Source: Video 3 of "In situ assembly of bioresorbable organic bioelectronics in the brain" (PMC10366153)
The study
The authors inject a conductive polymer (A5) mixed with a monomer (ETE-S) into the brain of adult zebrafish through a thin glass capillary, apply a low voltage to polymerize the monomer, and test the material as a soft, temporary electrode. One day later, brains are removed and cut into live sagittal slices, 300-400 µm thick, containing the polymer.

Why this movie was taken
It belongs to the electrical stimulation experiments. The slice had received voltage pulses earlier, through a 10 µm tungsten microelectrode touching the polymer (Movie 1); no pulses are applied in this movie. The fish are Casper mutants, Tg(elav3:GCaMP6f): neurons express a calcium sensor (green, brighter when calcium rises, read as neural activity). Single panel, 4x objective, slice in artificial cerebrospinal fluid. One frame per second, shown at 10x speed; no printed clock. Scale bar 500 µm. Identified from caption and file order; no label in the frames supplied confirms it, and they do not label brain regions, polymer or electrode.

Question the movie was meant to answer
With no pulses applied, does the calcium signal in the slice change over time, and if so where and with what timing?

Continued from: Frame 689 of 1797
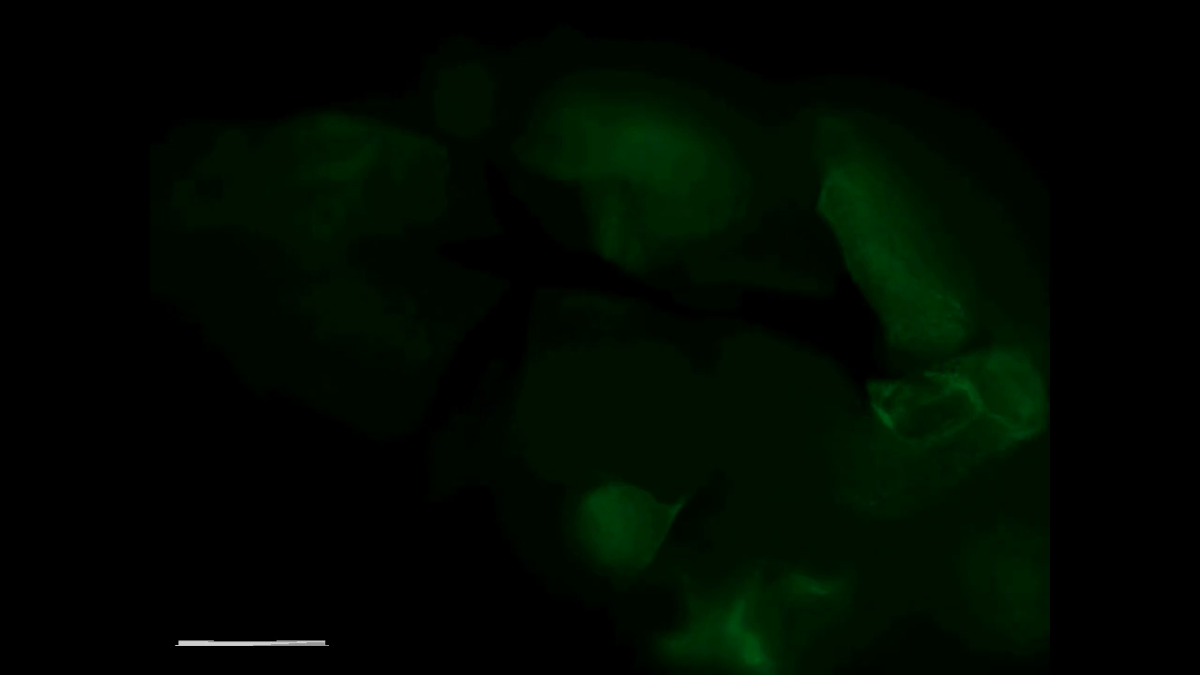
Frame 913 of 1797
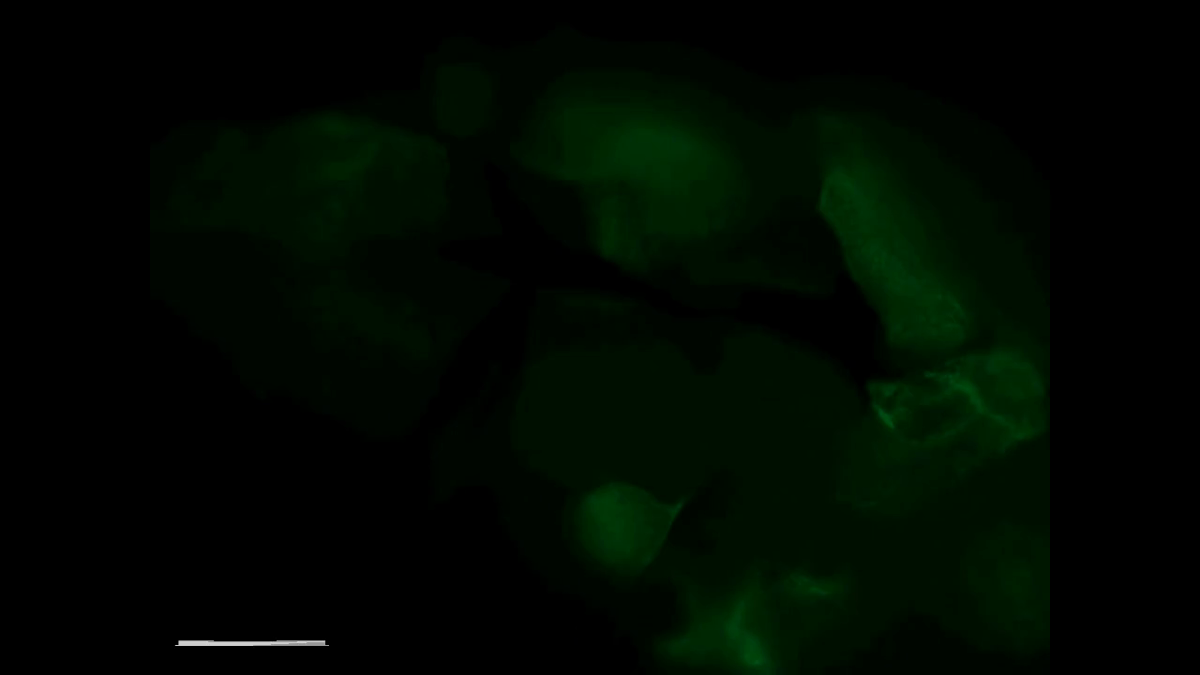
The clearest event about four to five minutes into the recording is in the hindbrain tissue behind the ring of strands. Its far side keeps brightening after 689, peaks near frame 745 and is back near rest by 865, a rise and fall of about 100 seconds counted from 560. Unlike the first event it stays on the far side: the core gains a little and the part meeting the strands hardly changes, so the same starting population can burst without recruiting its neighbours. The slow end probably reflects synaptic depression or potassium currents that reduce firing, with calcium cleared in step.

The presumed cerebellum no longer makes distinct bursts. Its tectal end still flickers by about five percent with irregular spacing, some ten times the noise in the ventral group, so neurons there are active but no longer pooled into large shared bursts. The hindbrain end is nearly flat. The tectum, ventral group and forebrain show no event, which makes the hindbrain fall local and not slice-wide bleaching.

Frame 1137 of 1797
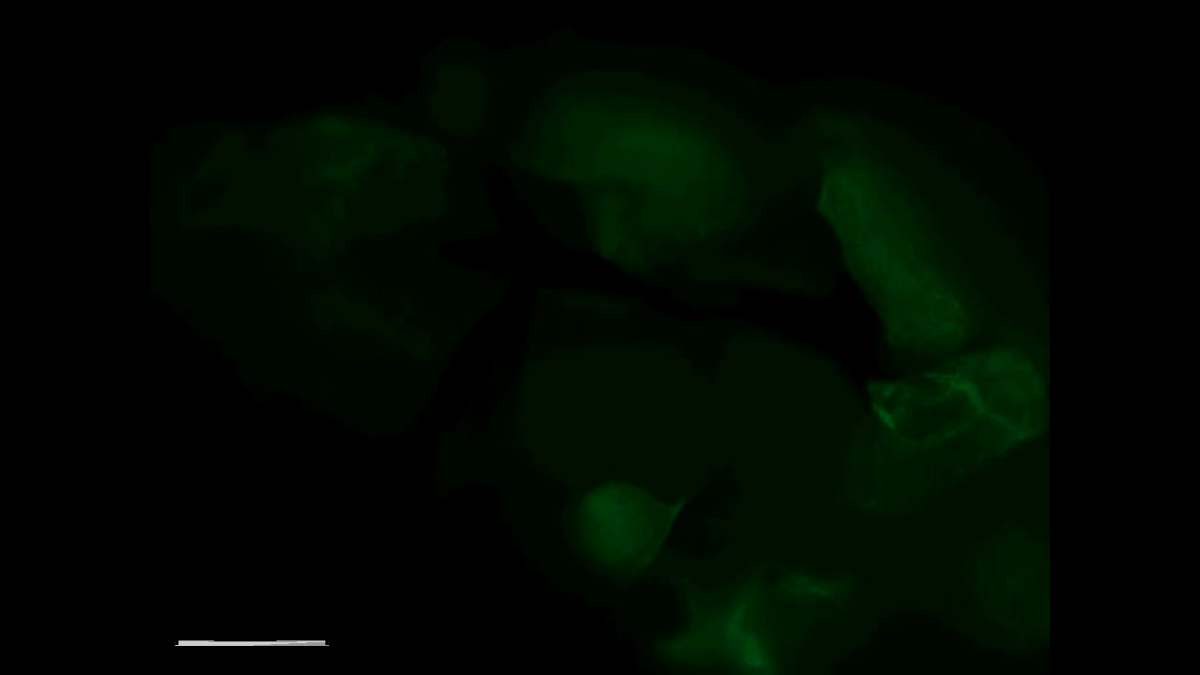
The slice shows no large event as it passes six minutes. Neurons of the presumed cerebellum hold a moderate calcium signal along the band, and only the tectal end keeps a small irregular flicker of about five percent, while the hindbrain end is almost flat. The deep quiet phases of the first minute are gone. This is probably asynchronous firing, with different cells active at different times so that the pooled signal is smooth, though weak residual bursts in a few cells would look the same and part of the steady level must be resting sensor fluorescence.

The hindbrain tissue behind the ring of strands stays at rest throughout, so its neurons are silent or sparsely active for well over a minute between events. The presumed tectum and forebrain dim by several percent over this stretch, slowly and without any step, as expected from bleaching, while the ventral group is nearly steady.

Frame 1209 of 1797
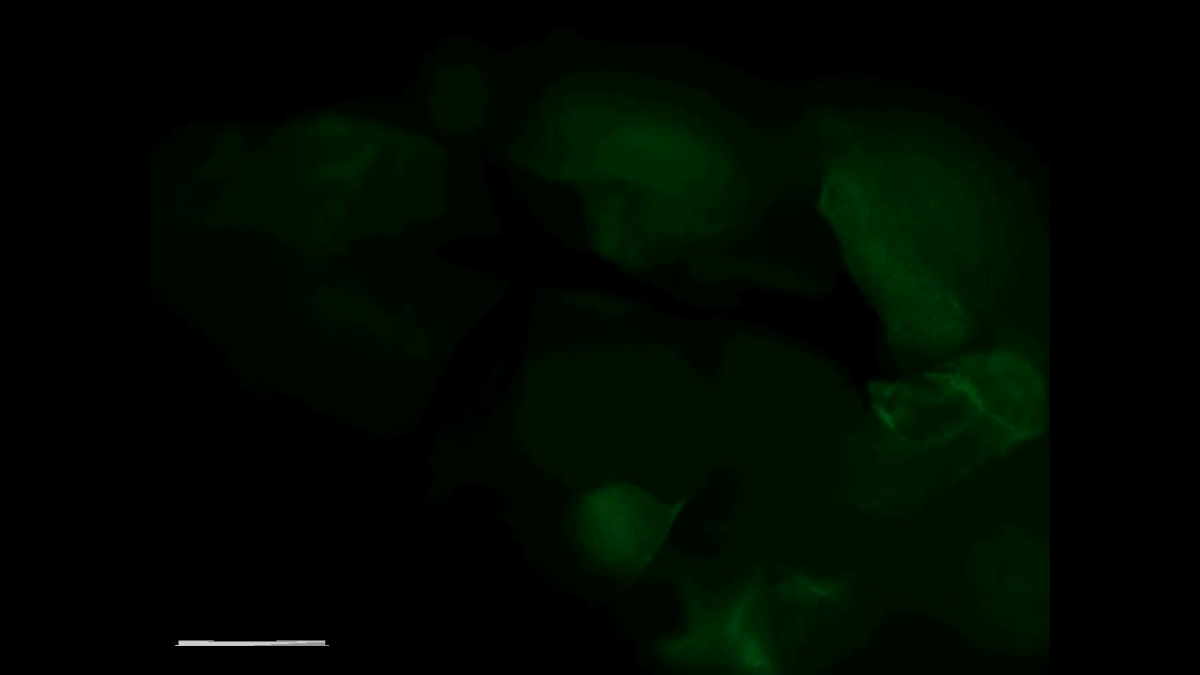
The broad, dim tissue on the outer side of the presumed cerebellum, away from the cleft, starts a new kind of event. Calcium rises first at about frame 1204 in a thin sliver at the outer surface, midway along the strip, and within two seconds the glow has widened inward and toward both ends. The bright inner band does not change at first, so light scattered from it cannot explain the glow. In zebrafish the outermost cerebellar layer is the molecular layer and the innermost the granule cell layer (PMC10368569), so if the band is granule cells, this outer tissue is probably where their axons contact Purkinje dendrites and calcium is rising in fine processes. The identification is a guess from position.

Up to this moment the tectal end only flickers weakly and the two ends do not swap, so no cerebellar burst visibly leads into the event. Neurons behind the hindbrain strands have crept up slightly, and the tectum and ventral group are steady, so the new activity is confined to the cerebellar region.

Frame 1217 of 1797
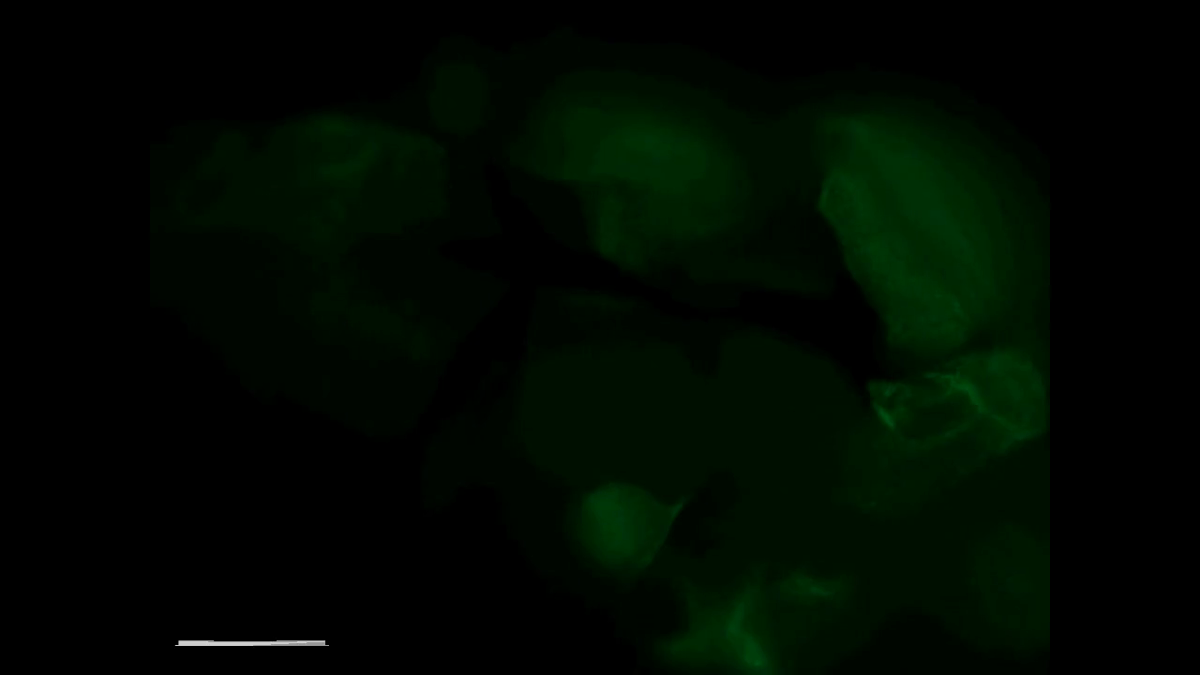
The outer tissue of the presumed cerebellum is undergoing a large calcium rise that spreads in order across it. From its start midway along the outer surface, the rise reaches points about 400 µm away toward the tectal corner and toward the hindbrain end within roughly two to three seconds, and it also advances inward, so that by frame 1217 the strip rivals the inner band while the band itself has only begun to brighten. A slightly dimmer lane still separates them.

If this is the molecular layer, granule-cell axons and any sensor-expressing Purkinje dendrites may be filling with calcium, though deeper neurons could contribute. The spread along the strip, of order 150 µm per second, is far slower than axonal conduction and lies near the top of the 1.7 to 9.2 mm per minute given for spreading depolarization (PMC9410770), in which released potassium and glutamate depolarize neighbouring cells. A synaptically recruited burst is the alternative; whether silence follows would help separate them. The tectum, ventral group and hindbrain strands show no comparable rise.

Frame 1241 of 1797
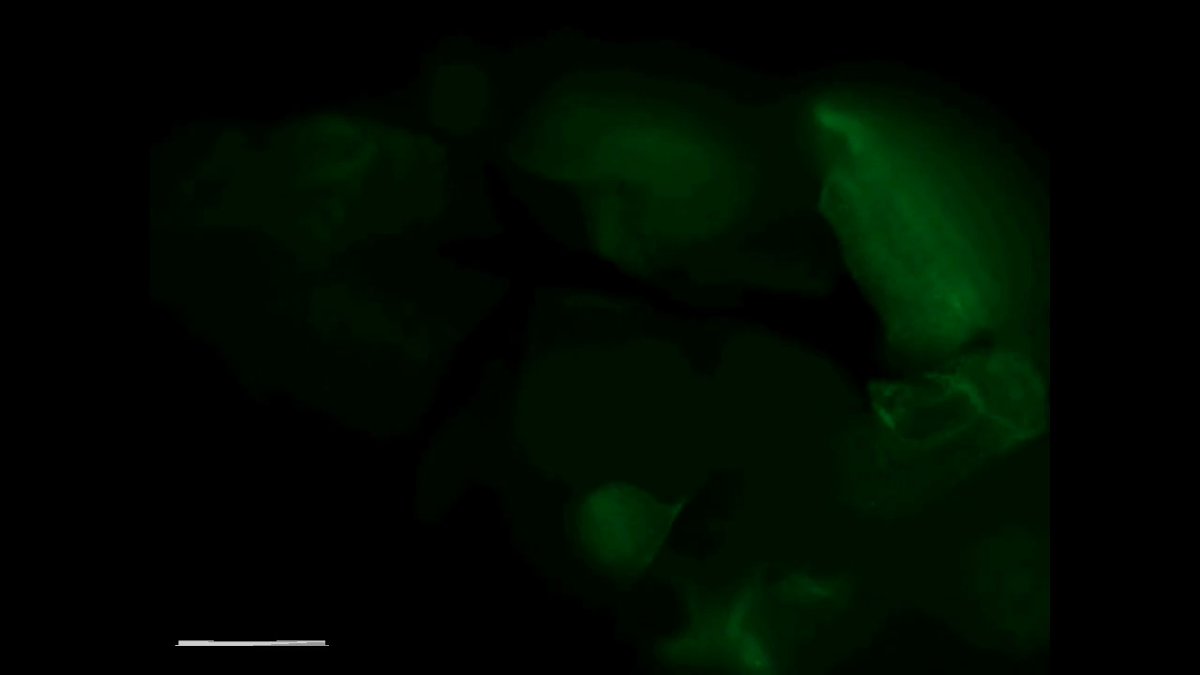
The presumed cerebellum has gone from an outer-tissue event to activation of nearly its whole width, because the calcium rise has moved inward. The outer strip is half-risen by about frame 1210 and the inner band by about 1228, so the half-risen edge crosses roughly 300 µm in under six seconds, near 50 µm per second or 3 mm per minute. The largest gain builds along the lane that had separated the two layers, perhaps where Purkinje cells lie. Scattered light may add to the inner signal but would not make it lag.

Neurons or processes at the tectal corner form a sharp hook only by about 1228, and a focus near the hindbrain end strengthens over the same period. Both ends come late because the event began between them, so their similar timing does not argue against a front. The inward pace lies within the range for spreading depolarization (PMC9410770), which an isolated zebrafish brain can support (PMC12540463), but recruitment through local synapses remains possible because calcium does not report membrane potential. The rise slows after 1233. The tectum, ventral group and hindbrain strands do not join.

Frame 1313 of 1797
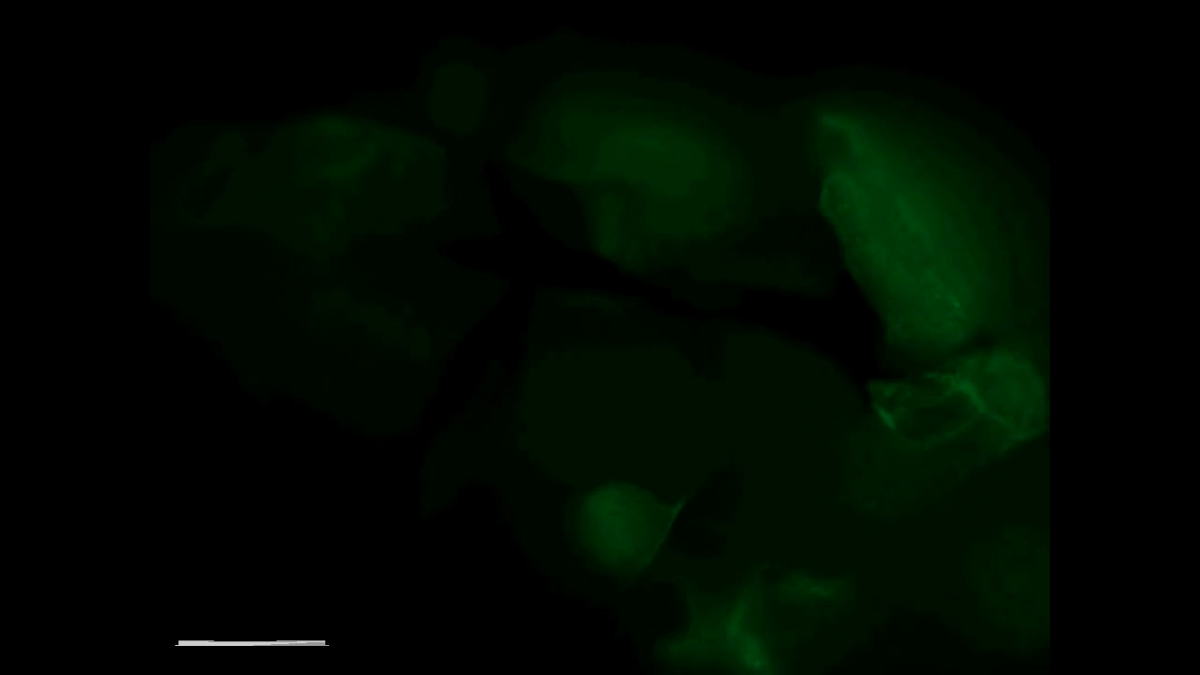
The presumed cerebellum is slowly winding down from its large event. Calcium peaks in the outer strip near frames 1243 to 1246, along the lane near 1255 and in the inner band not until about 1270, the same outer-to-inner order as the rise. The tectal-corner hook then fades fastest, losing half its gain by about 1300 to 1309, while the strip keeps more than half at 1313.

A decline over tens of seconds, far slower than GCaMP6f decay and than the ends of the earlier bursts, suggests lingering depolarization or slow clearance of an unusually heavy calcium load by pumps, exchangers and mitochondria. These frames cannot separate the two. No zone falls below its level before the event, but calcium can stay high in cells that have stopped firing, so this does not rule out spreading depolarization.

The hindbrain tissue behind the strands begins to rise in its turn: its far side gains speed from about frame 1295 and is more than a quarter above its earlier level at 1313. The ventral group holds steady, so lamp drift is unlikely.

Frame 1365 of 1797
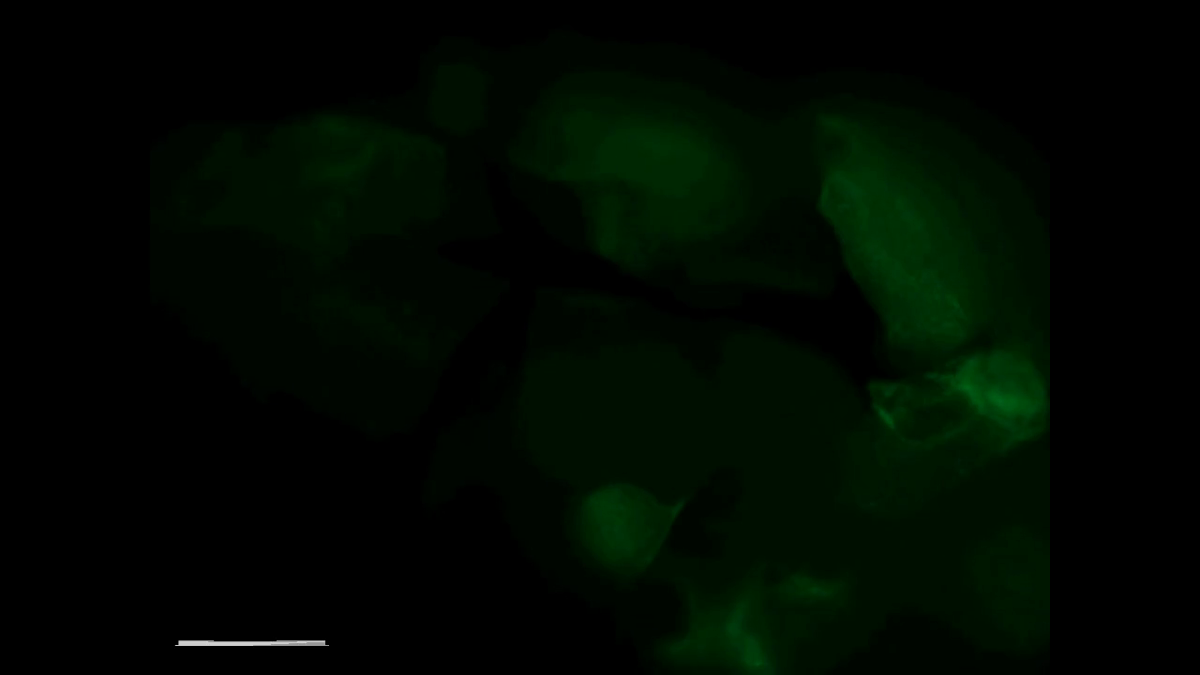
The hindbrain tissue behind the ring of strands carries its new calcium event upward while the presumed cerebellum recovers. Its neurons brighten steadily from 1313 to 1365, most strongly in the far and lower part of the rounded mass, with the part meeting the strands following. This is its third event, with onsets near frames 100, 560 and 1295, or gaps of roughly two and a half and four minutes, which favours a loose network process over a strict clock. It gains speed about 30 seconds after the cerebellar event began, so delayed excitation or spreading potassium is possible. The earlier two came without such an event, however, so a local source is enough.

In the cerebellum, the outer strip has lost about half its gain by 1350 and the tectal-corner hook most of its gain. The inner band settles toward its earlier level, and the weak flicker that the tectal end showed before the event is not visible during this fall. The ventral group is steady, so the opposite changes are local.

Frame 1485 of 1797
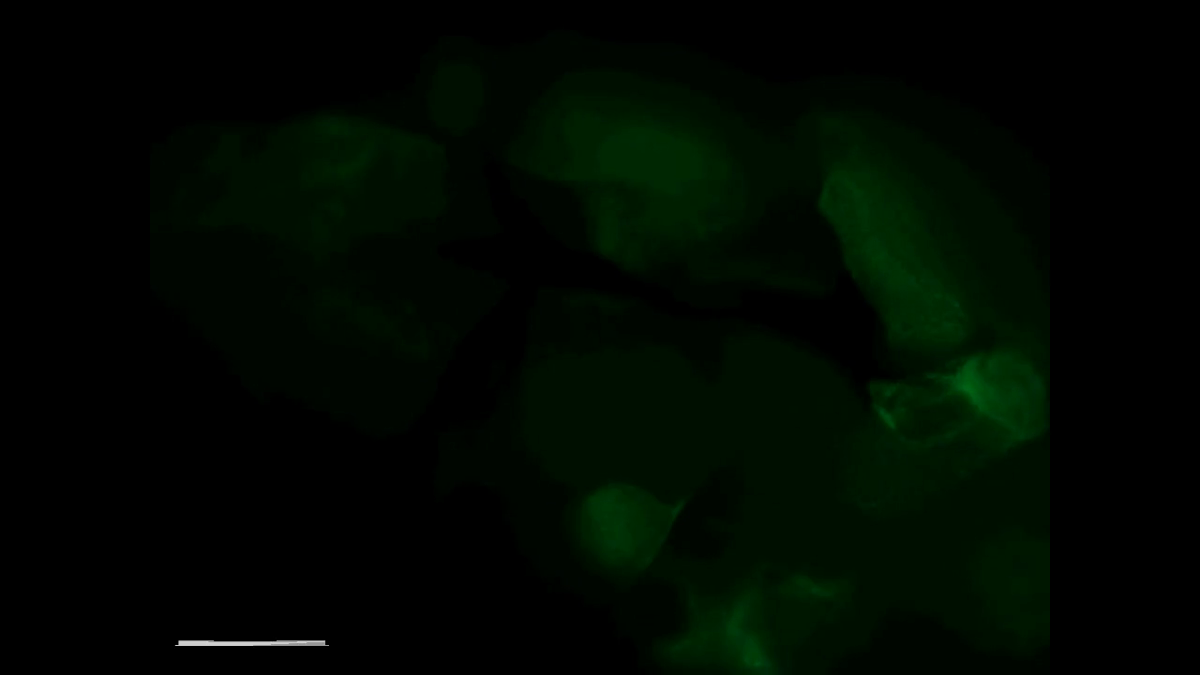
The hindbrain neurons behind the ring of strands carry their third calcium event through its peak and into decline. The far side peaks first, near frame 1381, the core near 1411, and the part meeting the strands near 1426, where the signal reaches more than twice its resting level. The peak thus travels about 180 µm in some 15 seconds, near 12 µm per second. The first event ran in the same order over the same path, so the route is reproducible: the far side probably holds the cells that start these events, and neighbours are recruited in turn. This pace is far too slow for axonal conduction and below the usual range for spreading depolarization. At 1485 the junction is still well raised while the far side has fallen most of the way.

The cerebellar outer strip has nearly returned to its earlier level by 1485. Its tectal-end flicker is about half as large as before the big event, so activity there is depressed although the tissue is not dark. Such lasting suppression is what spreading depolarization would leave, but a strong network burst followed by synaptic depression could do the same. The ventral group and tectum change little.

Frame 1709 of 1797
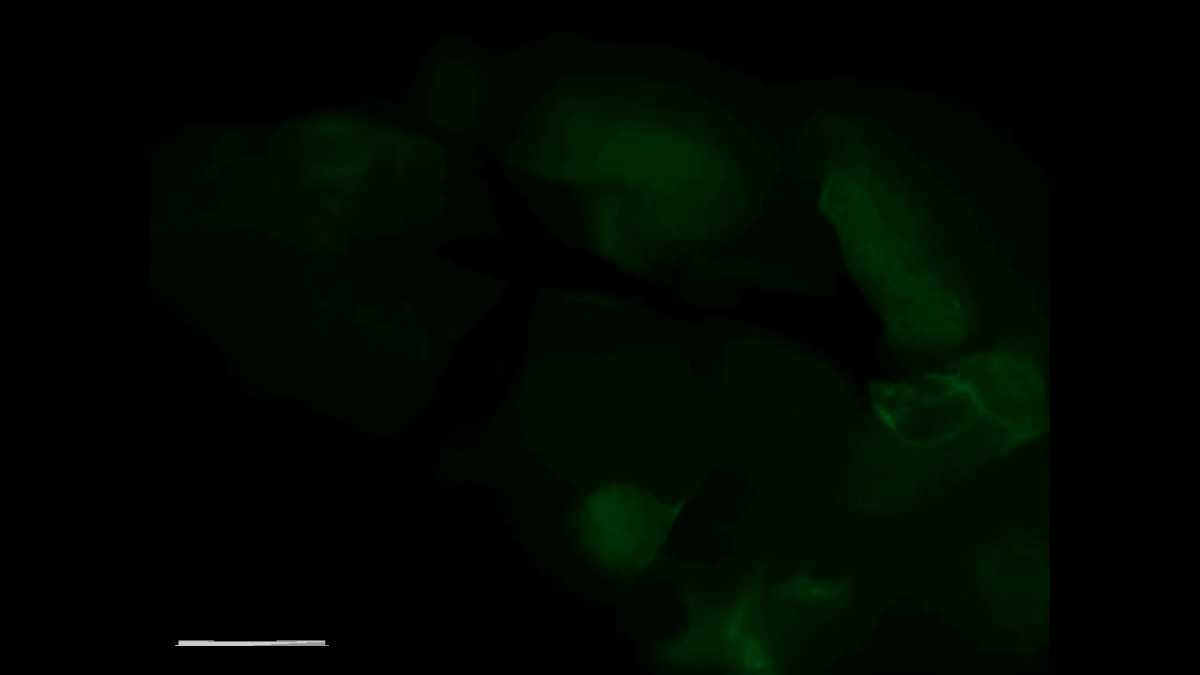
The hindbrain neurons behind the ring of strands finish their third calcium event and return to a low level. The far side is near rest by about frame 1520, the part meeting the strands by about 1560, and no further burst follows through 1709. Counted from 1295, the event lasted close to a minute and a half. Full recovery shows that these cells can still clear a long calcium load, which argues against lasting injury overload. The strands keep their signal after the mass dims, so much of their brightness is probably resting sensor in dense fibres or cells.

The presumed cerebellum stays moderately lit, with no burst, no end-to-end swap and no return of the outer-strip event. Flicker at its tectal end remains about half its level before the large event or less, in places close to noise, more than two minutes after that event began. The suppression that followed it therefore outlasts the calcium rise. The slow dimming shared with the forebrain and ventral group is probably bleaching. The tectum and ventral group show no event.

